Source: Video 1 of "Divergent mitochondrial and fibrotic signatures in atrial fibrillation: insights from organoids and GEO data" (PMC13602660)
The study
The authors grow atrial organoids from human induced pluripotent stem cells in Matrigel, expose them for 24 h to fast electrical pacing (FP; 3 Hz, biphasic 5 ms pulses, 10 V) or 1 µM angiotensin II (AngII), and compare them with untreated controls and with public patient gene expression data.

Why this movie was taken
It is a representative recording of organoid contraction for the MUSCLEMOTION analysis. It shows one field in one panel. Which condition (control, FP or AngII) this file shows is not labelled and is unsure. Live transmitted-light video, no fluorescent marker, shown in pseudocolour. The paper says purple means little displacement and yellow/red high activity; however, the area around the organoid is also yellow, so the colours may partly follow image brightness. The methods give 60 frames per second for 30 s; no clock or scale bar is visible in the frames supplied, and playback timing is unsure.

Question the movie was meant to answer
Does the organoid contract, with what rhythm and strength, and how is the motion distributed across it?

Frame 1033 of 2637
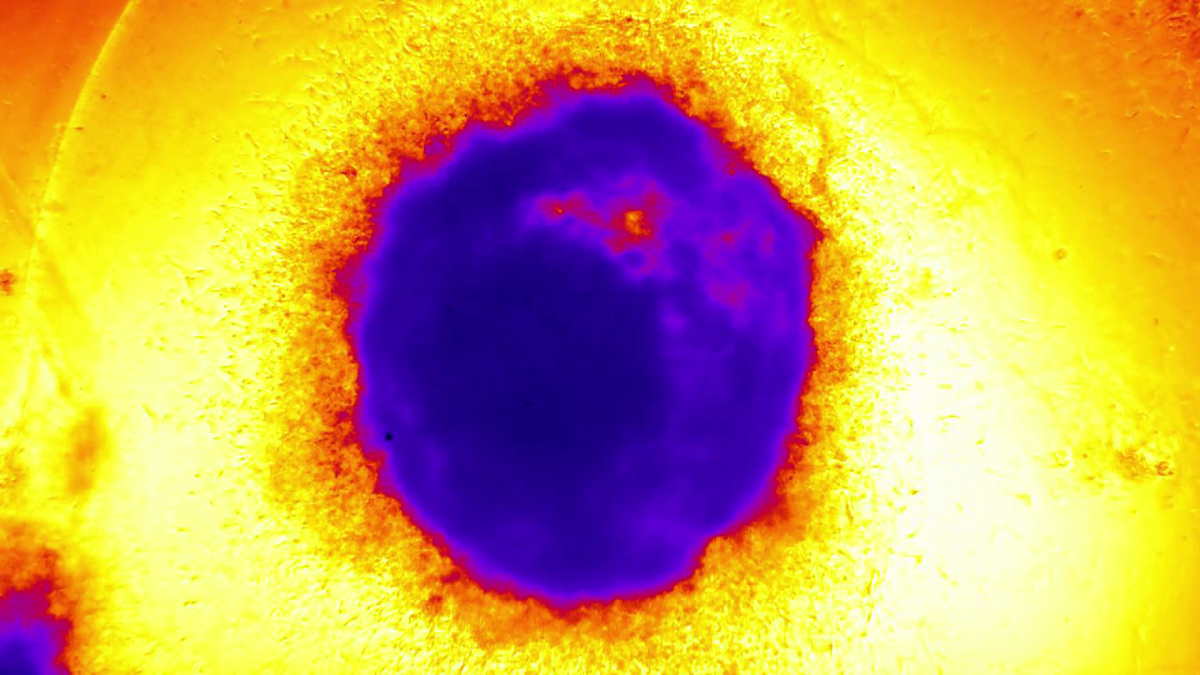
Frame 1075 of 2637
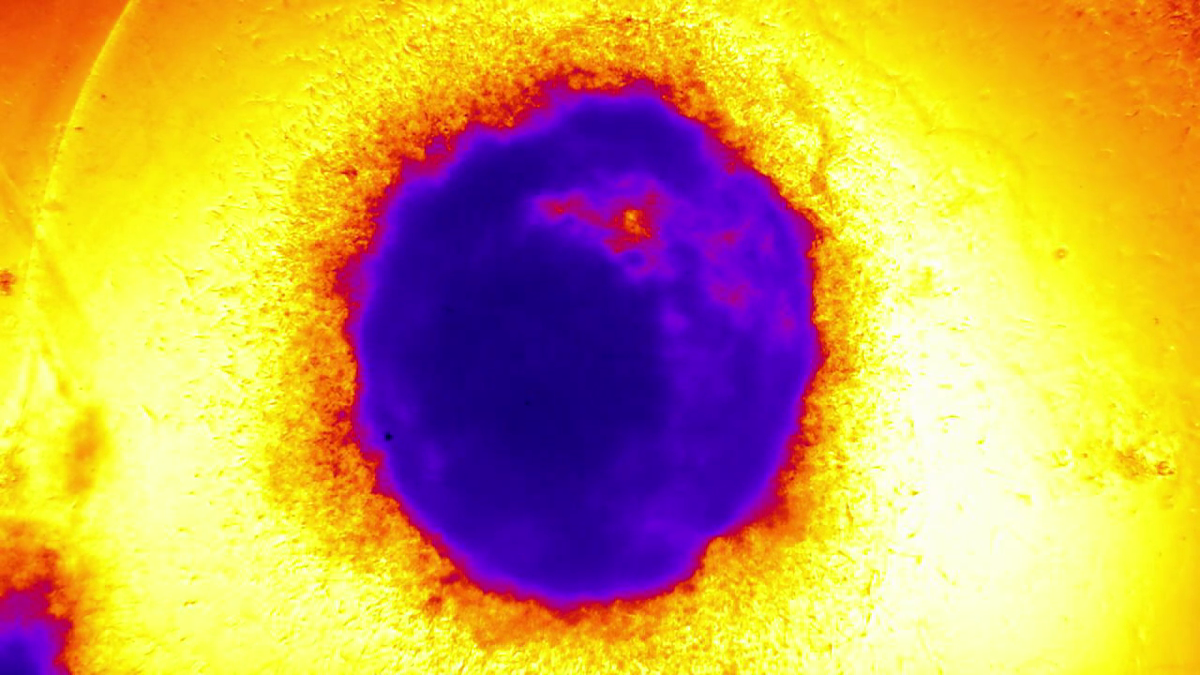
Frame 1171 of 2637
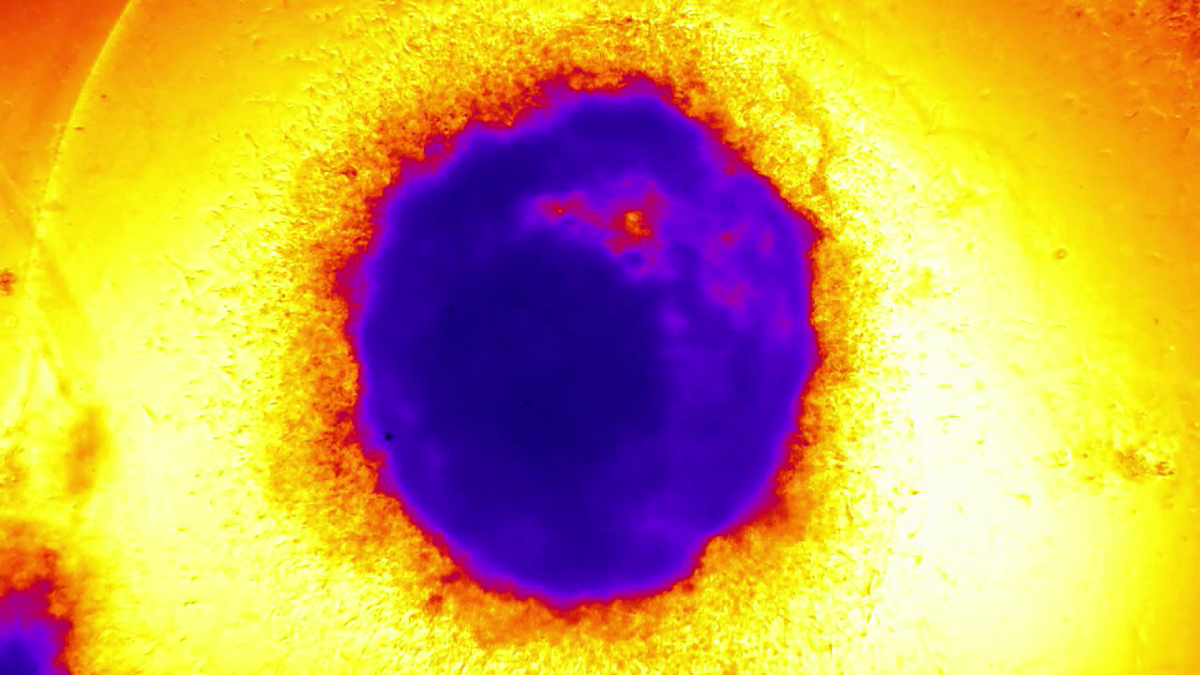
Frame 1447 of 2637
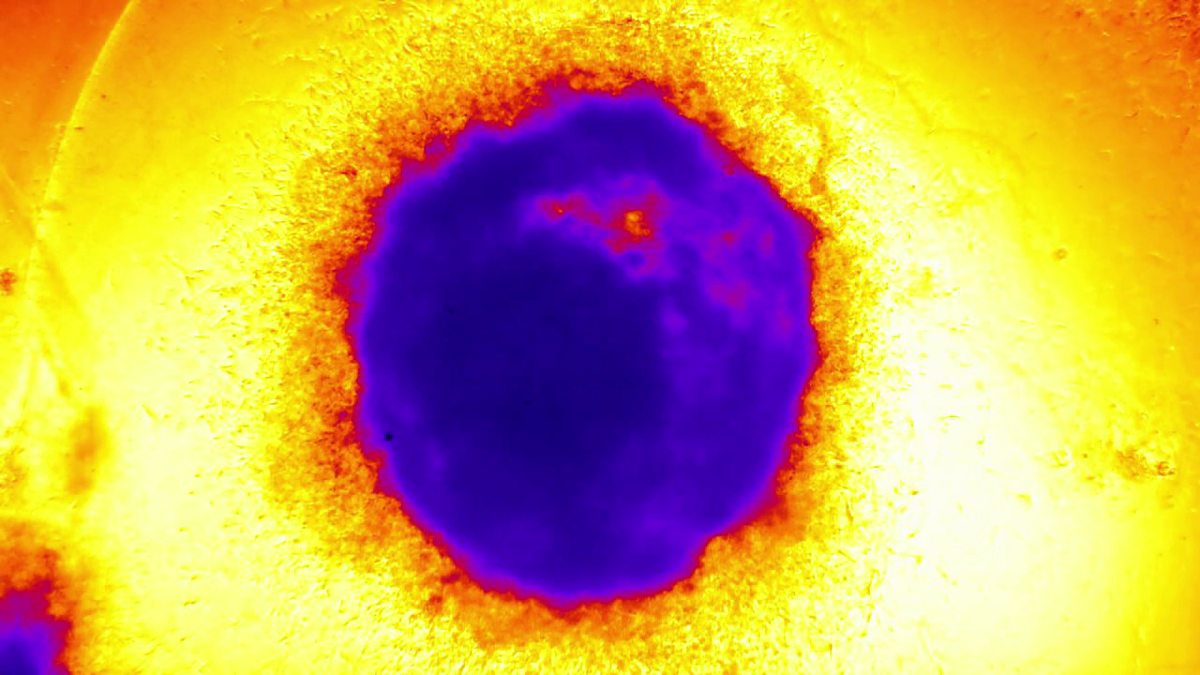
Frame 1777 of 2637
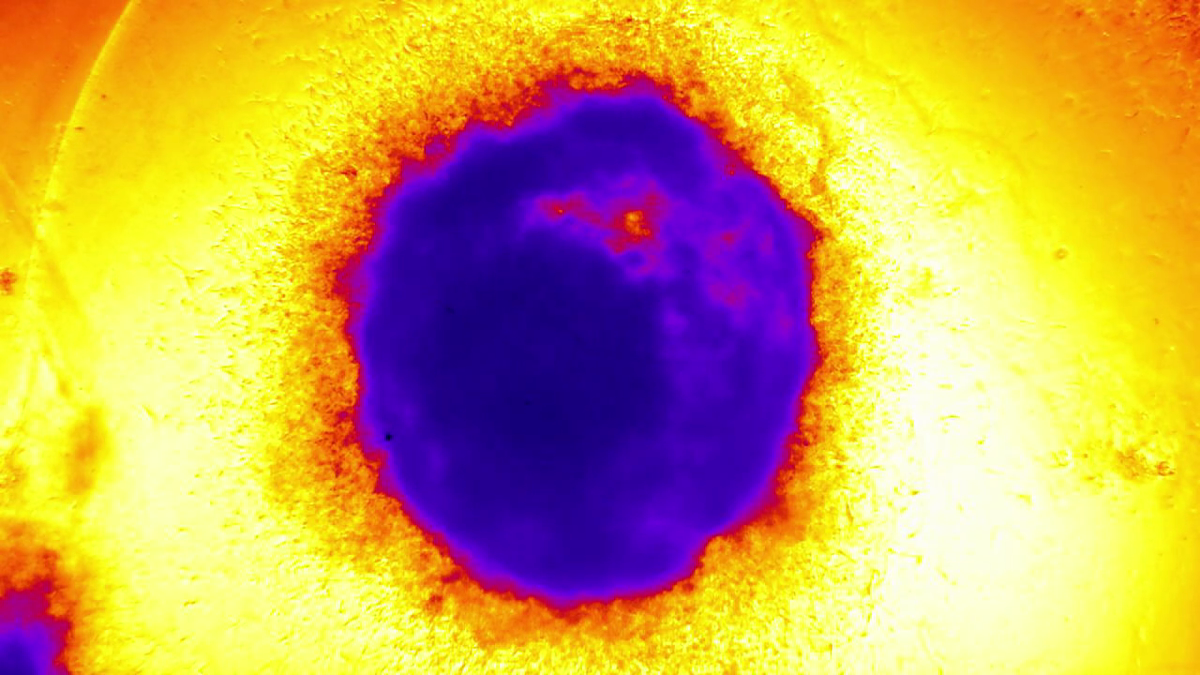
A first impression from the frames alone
Alternate flank beats pair with opposite partners, a period-two spatial pattern. Seen (note timings): from 861 to 1741, flank beats alternate between partners. The beats near 861, 1231 and 1571 fall within about 20 frames of base beats (881, 1211, 1591) with no near-shoulder answer; those near 1036, 1391 and 1741 are accompanied by the near shoulder and roof with no base beat. At 1941 the base (1971) and near shoulder (1996) both follow. Over this stretch the base interval (330-380) is close to two flank intervals (340-370). Across the movie 8 of 10 base beats lie within 40 frames of a flank beat. The base sometimes leads and sometimes follows. Inference: this looks like 2:1 subharmonic locking among weakly coupled zones, against my conclusion that the base is largely independent. Chance alignment of similar rhythms remains possible because the stretch is short.

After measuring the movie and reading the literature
Heart organoid zone skips some neighbour beats
In one lab-grown human heart organoid with several separately beating patches, all eight beats of one patch began just after a beat of its neighbour, which it answered 8 times out of 15, while a third patch that seemed to fill the gaps was probably in step only briefly by chance.

This organoid does not beat as one body. Local convergence maps show patches that contract separately: a base, a right flank, a near shoulder just above it, a roof and a large upper-left mass. At the three lone base or flank beats checked, the other patches stay at or below zero, so one patch is not simply dragging the others.

The reader's beat list is accurate. In 6 of 6 flank beats from 866 to 1741, partners alternate between base and shoulder/roof. The weakest is the shoulder at 1071, small and overlapped by an upper-left contraction, though the roof clearly beats at 1061. Outside this stretch the alternation fails, and 6 of 10 base beats, not 8, begin within 40 frames of a flank beat, against 4.5 by chance.

No voltage, calcium or local pacing exists, so any coupling is inferred. What can be tested is timing. All 8 shoulder beats begin 2-57 frames after a flank beat, including 4 of 4 outside the reader's stretch. With lag windows scanned, p is 0.002-0.007 under three kinds of surrogate and 0.037 under circular shifts. Because four zones were compared with the flank, the last does not survive correction. The shoulder answers 8 of 15 flank beats, in strict turn from 396 to 1741 (p=0.012 for a random 8 of 15), but then two of three, with scattered latency; and a small-shift test does not establish the alternation (p=0.135). A neighbour that follows with skipped beats is the likeliest reading. A steady 2:1 block is not shown.

The base does not belong to this lock on present evidence. Its phase in the flank cycle is scattered, and no lag window is favoured (6 of 10, p=0.47-0.83). Its interval drifts from about 230 to 380 and back to 210 frames, and for three intervals lay near twice the flank interval. The resulting run of nine is unusual under shuffled intervals (p=0.01) but not when the slow drift is kept (p=0.08 to 0.33). The reader's own earlier conclusion, a largely independent base, stands.

Both other movies also have patches with separate rhythms, but 0 of 2 show a locked 2:1 pair.

The text and supplement passages read do not report zone timing; no figure could be opened. Local synchronised subgroups in 2D clusters and N:M entrainment of human cardiac spheroids are published; what is left is skipped-beat following between neighbours in one 3D organoid. The deciding test is several minutes of calcium or voltage imaging with local flank pacing: the shoulder should follow, the base should not.

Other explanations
1. Three-zone 2:1 locking that includes the base (the reader's reading), about 12%.
FOR: exclusive base/upper alternation over 7 flank-beat labels (p=0.04 base shuffled, 0.06 upper pair shifted, 0.005 both).
AGAINST: no base-flank phase preference over 10 base beats; 3 intervals; chosen after seeing; base leads and follows by turns.

2. Chance alignment for every zone, about 25%.
FOR: few beats, similar rhythms, circular-shift p=0.037 before correcting for four zones, and small-shift p=0.135 for the alternation.
AGAINST: 8 of 8 trailing beats, including 4 of 4 outside the chosen stretch.

3. Mechanical drag imitating a beat: below 5%. Convergence is local and absent from neighbours at 3 of 3 lone beats. Mechanical coupling that triggers beats is a different matter and is untested.

4. Video artefact: below 2%. Beats are zone-specific and last about 50 frames.

5. Upper-left mass as a hidden driver of the rhythm: unlikely. Its 9 beats are unrelated to flank phase (R=0.12, p=0.6-0.9), but it may distort the weak shoulder event at 1071.

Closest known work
PMC13405318 (opened, passages) is nearest: label-free video of 2D cardiomyocyte clusters forms local synchronised subgroups; nearer clusters are more synchronous, rhythm-unstable ones weakly coupled. Same: separate zones, the adjacent pair associated and the farther base not. Left as new: the skipped-beat (8 of 15) relation between neighbours inside one 3D organoid; no N:M pattern in the passages read.

PMC12900431 (opened, passages): N:M entrainment of hiPSC cardiomyocyte spheroids by periodic stimulation, and 2:1/3:1 locking in a parasystole model. Same: subharmonic locking as a known behaviour of human cardiac oscillators. Differs: imposed stimulation and models.

PMC10891142 (opened, passages): simulated myocytes joined only through fibroblasts show delays and intermittent responses. Differs: simulation.

PMC8313529 (not opened; search abstract): mechanical communication between cardiac spheroids.

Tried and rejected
Tile displacement with PCA was dominated by noise in the dark core. Noise-weighted ICA separated base and roof but mixed the flank, so local convergence traces were used. ICA with the cubic contrast failed on MOESM2 and was redone. Base resetting the flank: no ordered effect. Roof locked to flank: 6 of 8 in the best window, p=0.13-0.21; R=0.54, p=0.01-0.13, not established. Fixed flank-shoulder-roof order: roof-to-shoulder onset lags +49, +17, -10, +38, +41, -43, +28 for the seven nearby pairs, rejected. Upper-left locked to flank: 5 of 9, p=0.7-0.9, rejected. Including or excluding the weak shoulder events (7, 8 or 9 beats) does not change the shoulder result. Searches found no paper with this exact pattern.

